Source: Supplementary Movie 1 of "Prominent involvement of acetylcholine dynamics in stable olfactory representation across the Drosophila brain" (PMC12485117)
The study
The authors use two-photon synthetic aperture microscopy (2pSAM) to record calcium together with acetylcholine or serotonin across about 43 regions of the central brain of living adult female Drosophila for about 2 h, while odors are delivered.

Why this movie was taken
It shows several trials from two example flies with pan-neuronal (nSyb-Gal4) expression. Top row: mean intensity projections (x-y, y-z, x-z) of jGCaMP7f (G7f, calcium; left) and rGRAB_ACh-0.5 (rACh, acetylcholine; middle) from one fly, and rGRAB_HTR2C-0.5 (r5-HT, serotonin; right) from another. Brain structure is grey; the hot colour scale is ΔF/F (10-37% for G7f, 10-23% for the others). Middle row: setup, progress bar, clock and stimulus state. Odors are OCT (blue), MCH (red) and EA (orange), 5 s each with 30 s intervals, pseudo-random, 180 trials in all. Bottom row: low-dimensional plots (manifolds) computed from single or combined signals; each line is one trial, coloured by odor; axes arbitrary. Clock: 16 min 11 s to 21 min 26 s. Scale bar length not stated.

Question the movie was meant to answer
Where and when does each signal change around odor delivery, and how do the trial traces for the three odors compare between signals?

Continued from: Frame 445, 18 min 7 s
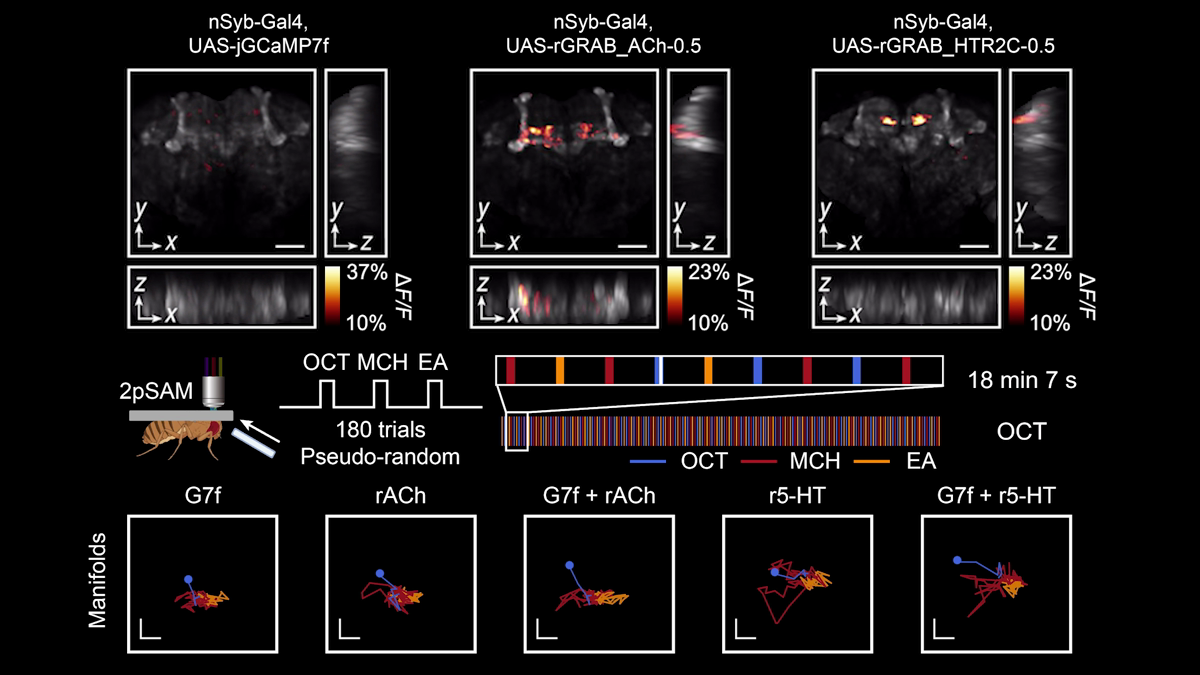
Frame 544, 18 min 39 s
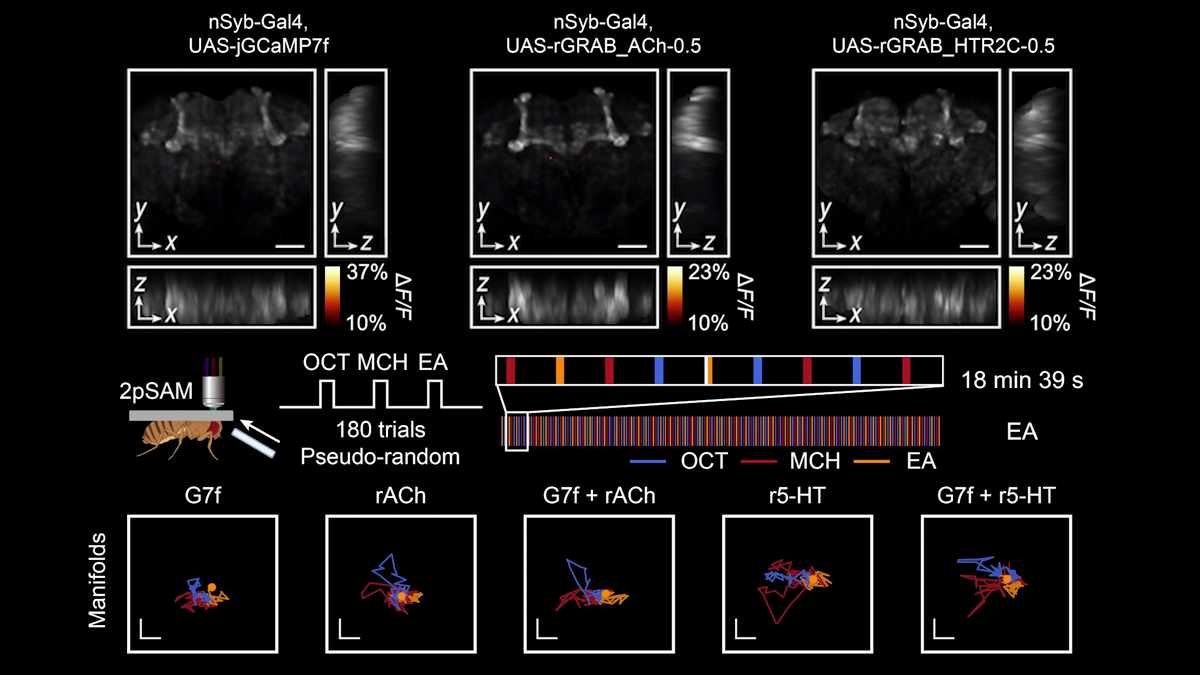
The brain recovers from OCT in the now-familiar order, with serotonin outlasting the other signals. By 18 min 12 s, a few seconds after odor ended, calcium and acetylcholine are almost entirely below threshold, fitting the end of Kenyon cell release and rapid acetylcholine breakdown. Dorsomedial serotonin in the other fly is still strong on both sides then, persists mainly on one side at 18 min 17 s, and is down to specks by 18 min 23 s. This tail is at least as long as MCH's, so prolonged serotonin is not specific to MCH; EA's brief signal is the exception so far.

The acetylcholine trace is still far from rest at 18 min 12 s, suggesting that a subthreshold regional pattern outlives the visible lobe signal, then returns by 18 min 17 s. The serotonin trace settles back through MCH territory.

EA has just begun. Isolated calcium and acetylcholine specks near the midline resemble resting flicker, and although the calcium trace has stepped away from rest, this cannot yet be called EA coding.

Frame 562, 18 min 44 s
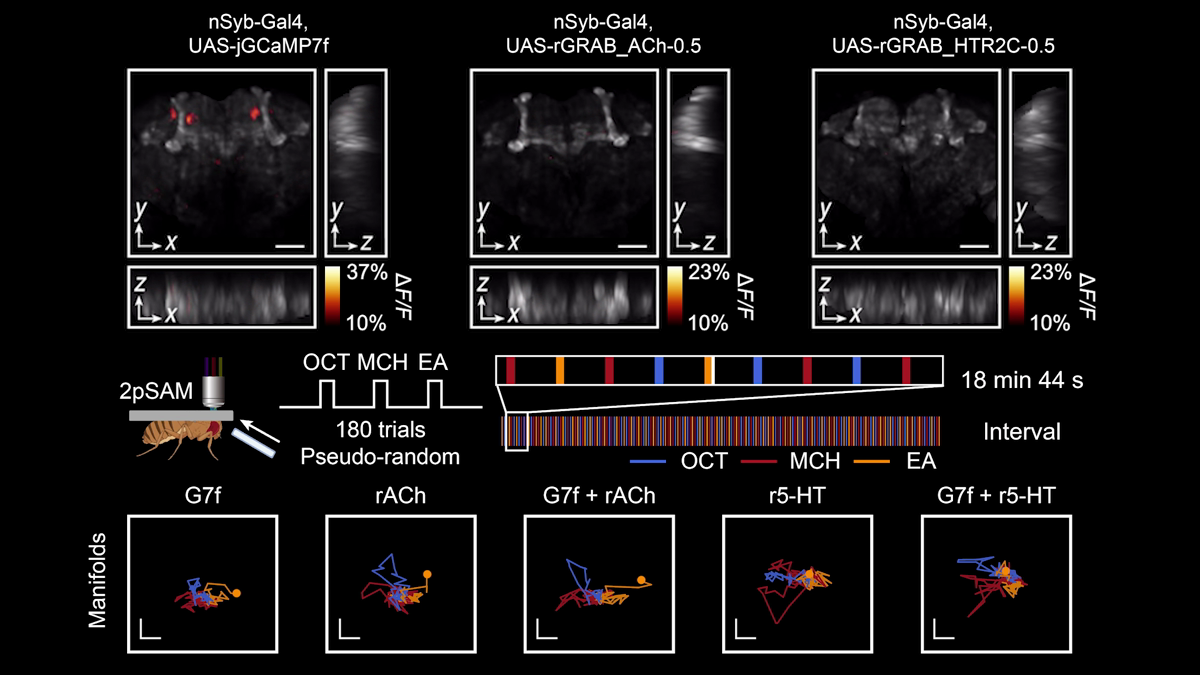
EA again excites the brain strongly but briefly, and this time with no visible serotonin response. Calcium saturates the scale beside both vertical lobes within about a second, as patches grow near the midline; the calcium speck there at onset was therefore probably an early response. It fades while EA is still on, leaving dorsal remnants as the odor ends.

Acetylcholine flares at 18 min 40 s at the vertical-lobe bases, partway up the lobes and medially, falls to about a third by 18 min 42 s and is nearly gone by 18 min 43 s, about a second before odor offset. EA's cholinergic response is thus brief rather than clearly weak, probably because Kenyon cell firing is transient and acetylcholinesterase acts fast.

In the other fly, serotonin stays below 10% throughout. With the weak first EA response, this suggests EA recruits serotonergic neurons poorly, though state could contribute.

The calcium and calcium-acetylcholine traces return to the EA side, farther out than before, largely after the peaks: a second hint of repeatability. The acetylcholine trace alone also leaves on that side. The serotonin trace stays near rest.

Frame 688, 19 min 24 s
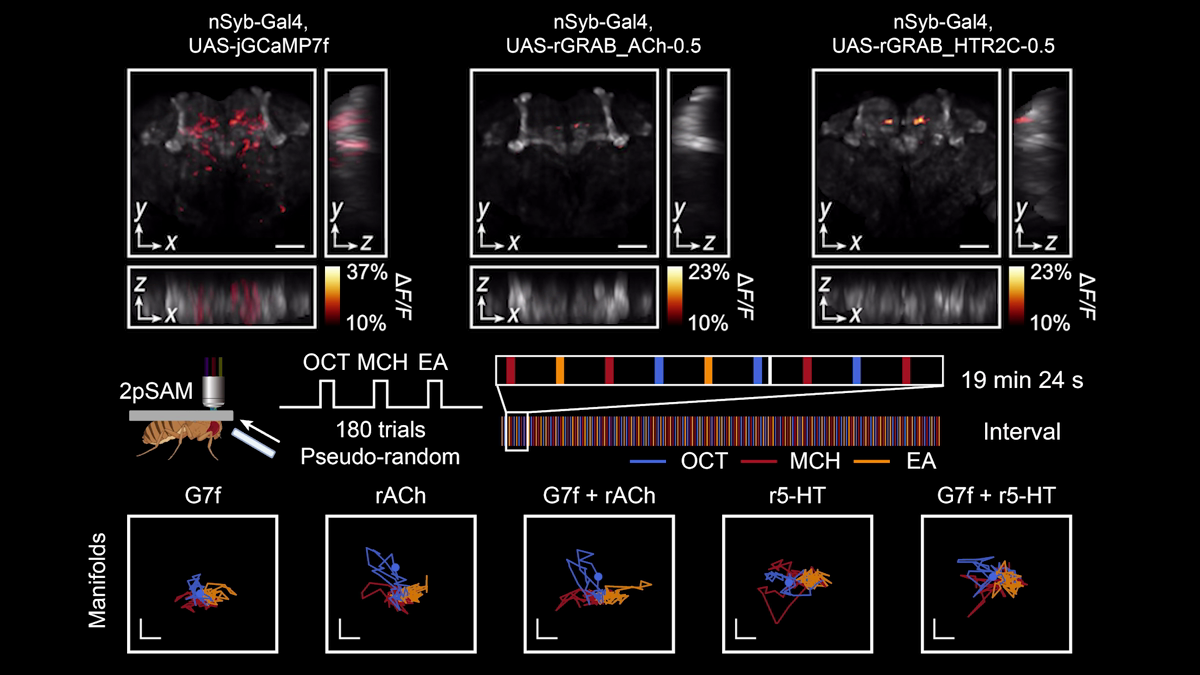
After EA the brain clears all three signals by 18 min 51 s and rests until the second OCT pulse, when calcium and acetylcholine part company. Calcium answers within about 1.5 s, but only as dim, scattered dorsal and midline patches, without the saturated bilateral peak of every earlier pulse. Acetylcholine along the medial lobes nevertheless rises as strongly as with the first OCT, so odor drive reaches the Kenyon cells, their probable source; the dorsal neuropil seems less responsive, perhaps through changed state or added inhibition.

Instead of clearing, calcium holds a low level, then begins to spread in dorsomedial neuropil about 5 s after odor ended, beyond its extent late in the pulse, while acetylcholine is nearly gone from the lobes. Since the first OCT trial lacked this, it is probably movement- or arousal-related rather than a fixed odor-off response; brain motion could also contribute. In the other fly, serotonin climbs slowly, peaks only after the odor, about 9 s from onset, and is still present dorsomedially on both sides: OCT's long tail again, but at about half its earlier strength.

The acetylcholine and calcium-acetylcholine traces, and calcium's more modestly, return to OCT's earlier direction, a first hint of repeatability, while the serotonin trace alone again overlaps MCH.

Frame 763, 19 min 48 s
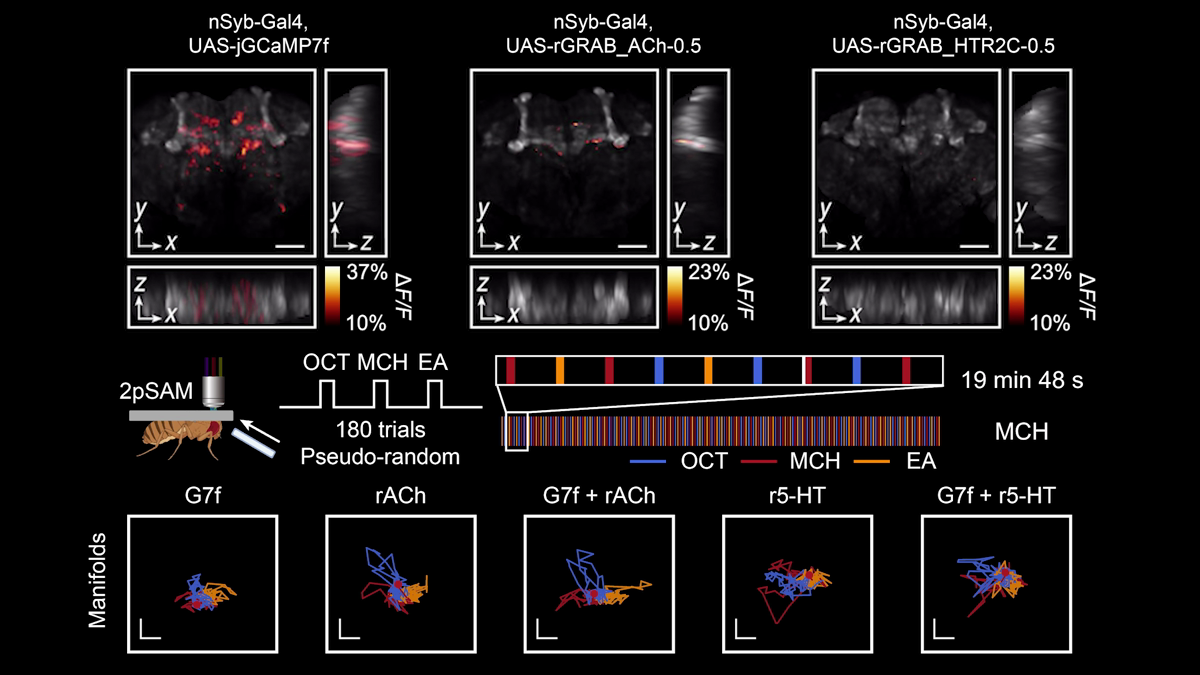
The calcium fly's brain enters a prolonged raised-calcium state that outlasts OCT by tens of seconds. Calcium grows until about 19 min 28 s in dorsal and midline neuropil, stays high through 19 min 39 s, then weakens without clearing before MCH arrives. Sustained arousal or movement is a likely cause. A shift of the brain could also lift the baseline, and the fixed structural image could not reveal one, although acetylcholine in the same fly shows only specks near the medial lobes, so widespread cholinergic release is unlikely.

In the other fly, dorsomedial serotonin fades by 19 min 28 s, is nearly gone at 19 min 32 s and stays quiet afterwards, repeating OCT's slow but complete clearance.

The acetylcholine and combined traces have left OCT territory, and MCH begins near rest. Even the calcium trace starts there, so the extra calcium barely shifts it along these axes. MCH is just on: calcium patches and acetylcholine specks at the medial lobes cannot yet be separated from this raised background.

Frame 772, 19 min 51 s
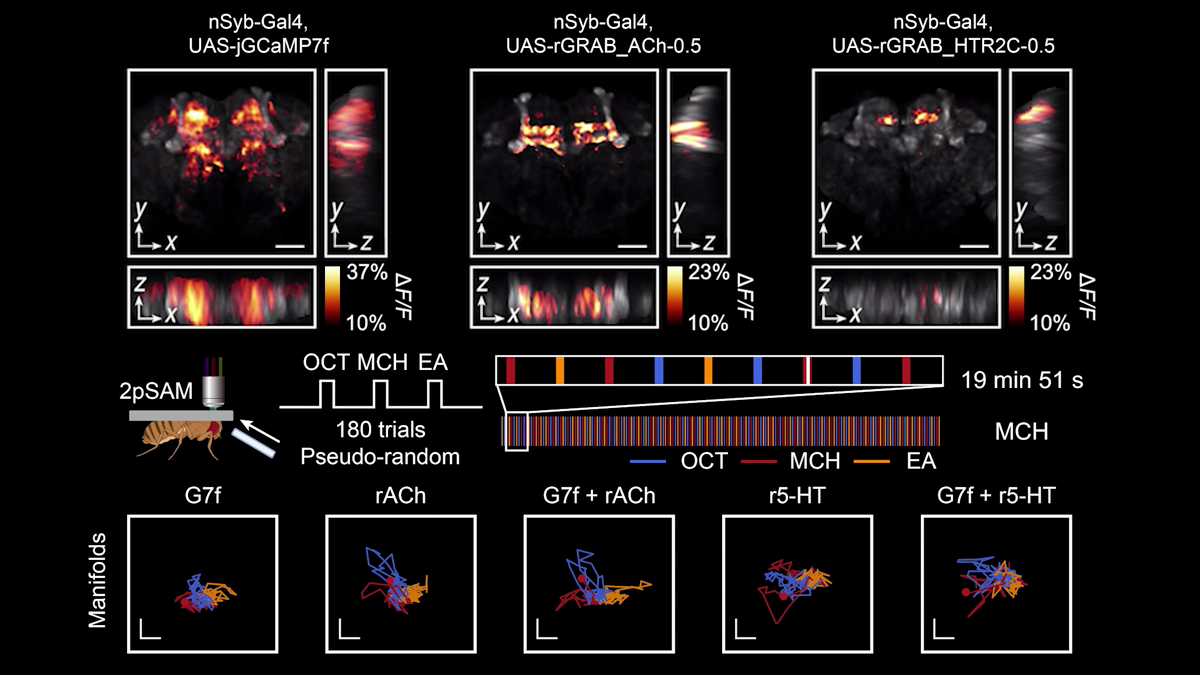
The third MCH pulse drives the calcium, acetylcholine, serotonin sequence on top of the raised-calcium state. By 19 min 49 s calcium saturates the scale in dorsal neuropil on both sides and spreads through the midline patches. It then declines only partly, whereas the second MCH response had shrunk to weak patches at a similar time. Adaptation and inhibition probably still act, but persisting arousal or movement, or a shifted baseline, holds calcium up.

Acetylcholine rises almost with calcium, strengthens along both medial lobes and is still high at 19 min 51 s, consistent with strong Kenyon cell release. In the other fly, dorsomedial serotonin goes from specks to strong patches on both sides within about two seconds.

The calcium trace stays on the MCH side, and the serotonin traces move out that way. The acetylcholine and calcium-acetylcholine traces instead head toward OCT, weakening my earlier hint of MCH repeatability for the latter; altered state or similarly strong medial-lobe release could explain this.

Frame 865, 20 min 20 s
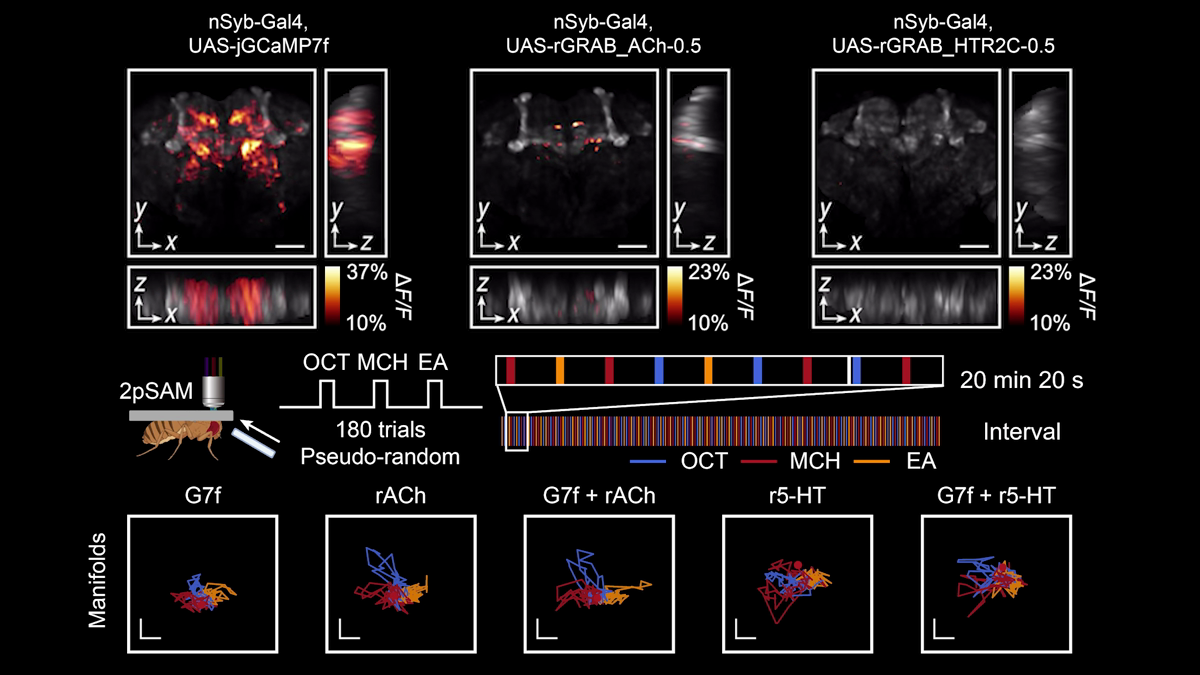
The calcium fly's brain stays in its raised-calcium state after MCH, now nearly a minute old, while the transmitters clear. Calcium dips by 19 min 55 s, just after odor offset, climbs again by 20 min 0 s in dorsal and midline neuropil, then waxes and wanes: it sags by 20 min 7 s, recovers near 20 min 13 s, drops to about half its 20 min 0 s extent at 20 min 17 s, and is climbing again now. The same sites brighten and dim together. jGCaMP7f should unbind calcium too fast to explain so long a state, and these swings over seconds are hard to explain by a fixed displacement of the brain. Ongoing activity that fluctuates, as in repeated arousal or movement, fits better, though moving tissue could still contribute.

Acetylcholine leaves most of the medial lobes by 20 min 0 s, as expected once Kenyon cell release falls. Specks near the midline shrink slowly and persist, from local release or perhaps motion. In the other fly, serotonin is faint by 20 min 0 s and gone by 20 min 5 s, repeating MCH's slow clearance.

The acetylcholine and calcium-acetylcholine traces turned back to MCH territory, so their OCT-ward step was brief and I overweighted it. The serotonin trace wanders with serotonin below threshold, again resting drift.

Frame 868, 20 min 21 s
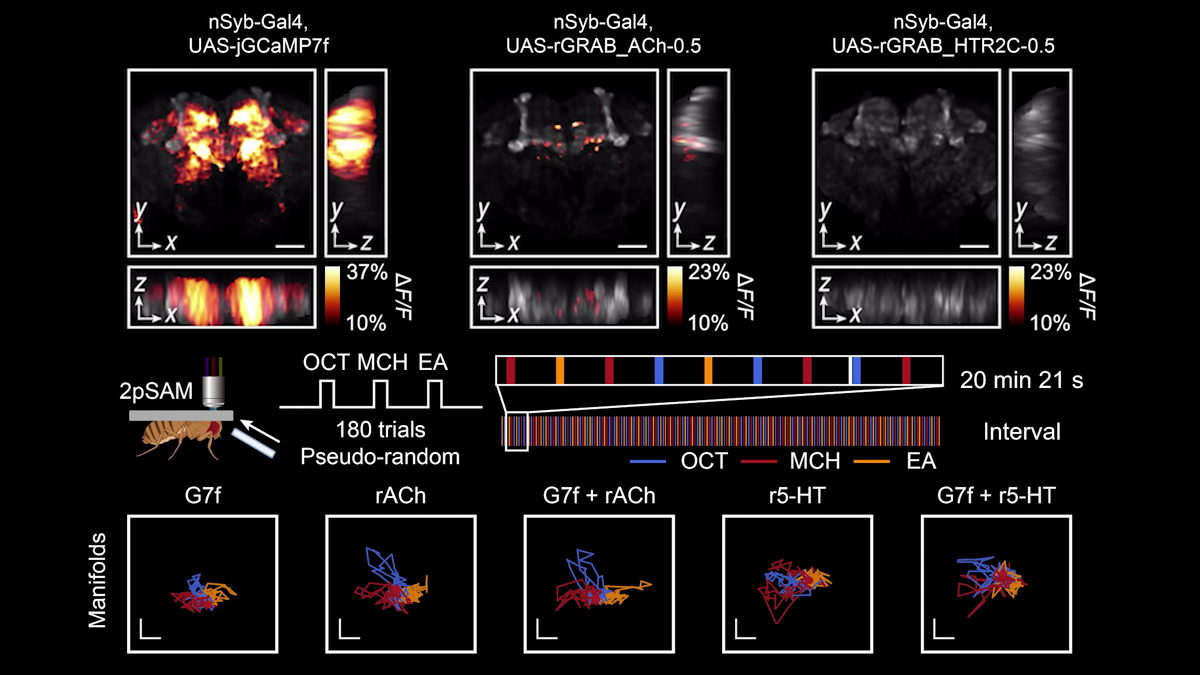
The calcium fly's brain surges into widespread high calcium with no odor present: the stimulus state is still interval, just before OCT. The climb began from a trough at about 20 min 17 s and now steepens: within about a second, calcium saturates much of the dorsal and midline neuropil on both sides, through most of the imaged depth, with weaker spread lateral to the vertical lobes. These sites overlap those excited by all three odors, strengthening the case that part of the odor response is a shared arousal or movement component. In other fly studies, walking raises calcium across most of the brain (PMC10168698; PMC6395010), so a spontaneous movement bout is likely, though behavior is not shown.

Acetylcholine gains only a few specks near the midline in the same fly, without lobe-wide Kenyon cell release. Such a sudden, calcium-selective rise is poorly explained by fixed displacement, though transient motion could contribute. Serotonin in the other fly stays quiet. OCT will therefore start from an elevated calcium state, which must not be credited to the odor.

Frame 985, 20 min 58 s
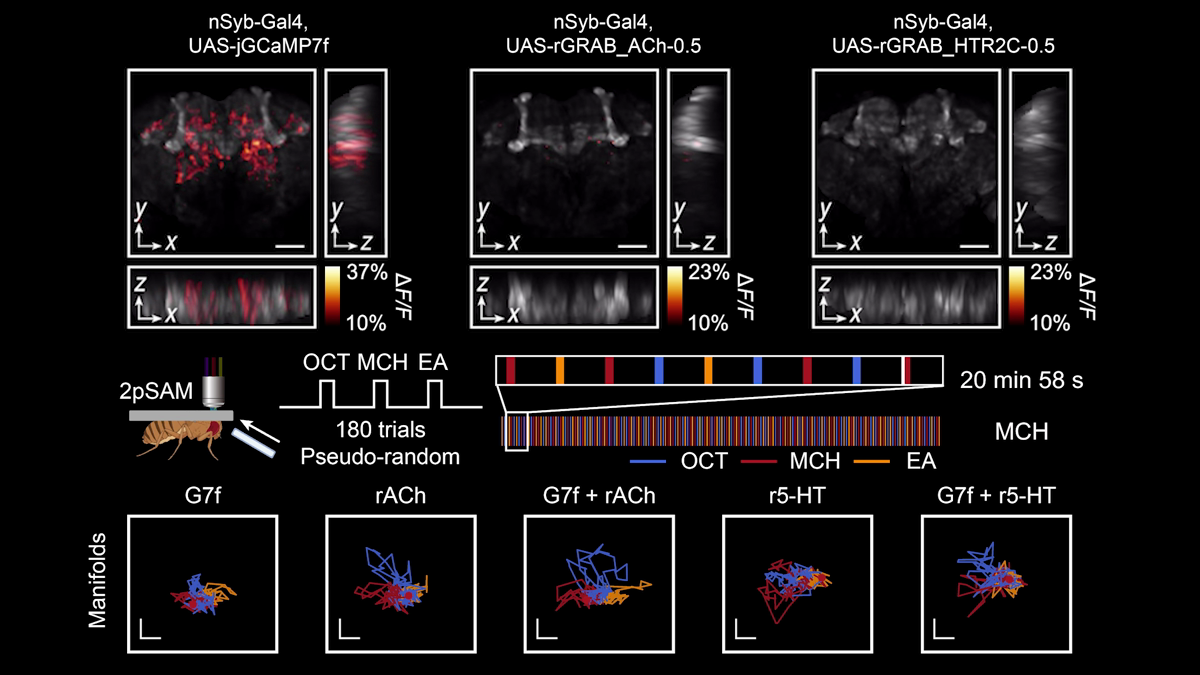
OCT arrives on top of the odorless surge, and the calcium fly's raised state begins to unwind only afterwards, unevenly. Calcium stays at its ceiling for about a second of OCT, falls by about a third by the end of the pulse, rebounds to saturation at 20 min 30 s, then declines in steps to patches. Earlier dips were also followed by regrowth, so release from odor-evoked inhibition is plausible alongside movement bouts.

Acetylcholine lights the medial lobes within about a second of OCT onset, probably from Kenyon cells, and declines before odor ends. It then rises a second time with the calcium rebound, after OCT is off, reaching up the vertical lobes as well, and is gone by 20 min 39 s. This time Kenyon cells probably share in the odorless rebound, unlike in the surge before OCT.

In the other fly, serotonin shows no clear response during or after OCT, when it previously persisted. OCT's serotonin release is therefore less repeatable than I implied; habituation or altered state could suppress it.

The calcium-acetylcholine trace loops far into OCT territory and back, and calcium alone again leaves on the OCT side despite the raised state, while acetylcholine alone follows its earlier OCT path less closely. MCH has just begun, without a clear response yet.

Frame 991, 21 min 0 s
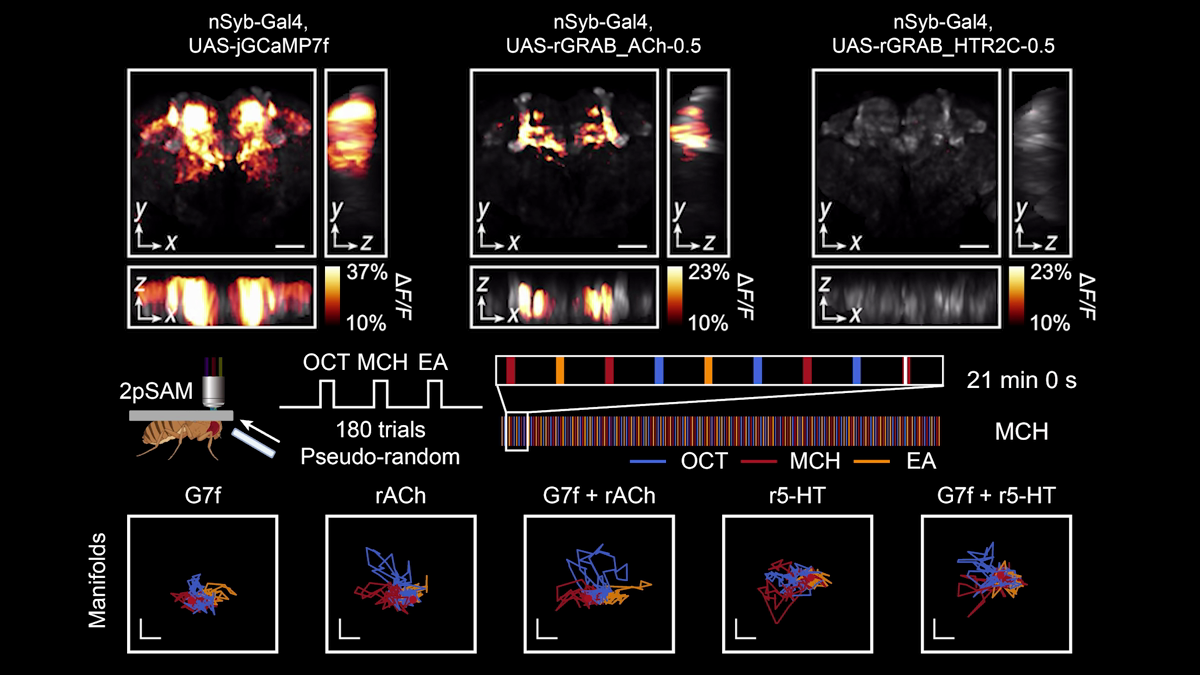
The fourth MCH pulse sets off one of the strongest calcium and acetylcholine responses so far, on top of a raised state that had partly subsided. Within about a second, calcium saturates dorsal neuropil on both sides, joins the midline patches and spreads lateral to the vertical lobes, possibly toward the lateral horns. It also overlies the vertical-lobe tips, so Kenyon cell axons may contribute, though projection could superimpose neighboring neuropil. By 21 min 0 s it has barely begun to decline. Because the odorless surge looked similar, arousal or movement may be amplifying the odor drive.

Acetylcholine follows within a second along the medial lobes, at the vertical-lobe bases and up their inner sides, and is still rising, probably from Kenyon cells.

In the other fly, serotonin is still below threshold about 2 s in, when the third MCH pulse had begun to show its first patches. The lag is short, so the response may only be slower or smaller. After the missing OCT response, habituation or a changed state could explain either. The traces have barely moved.

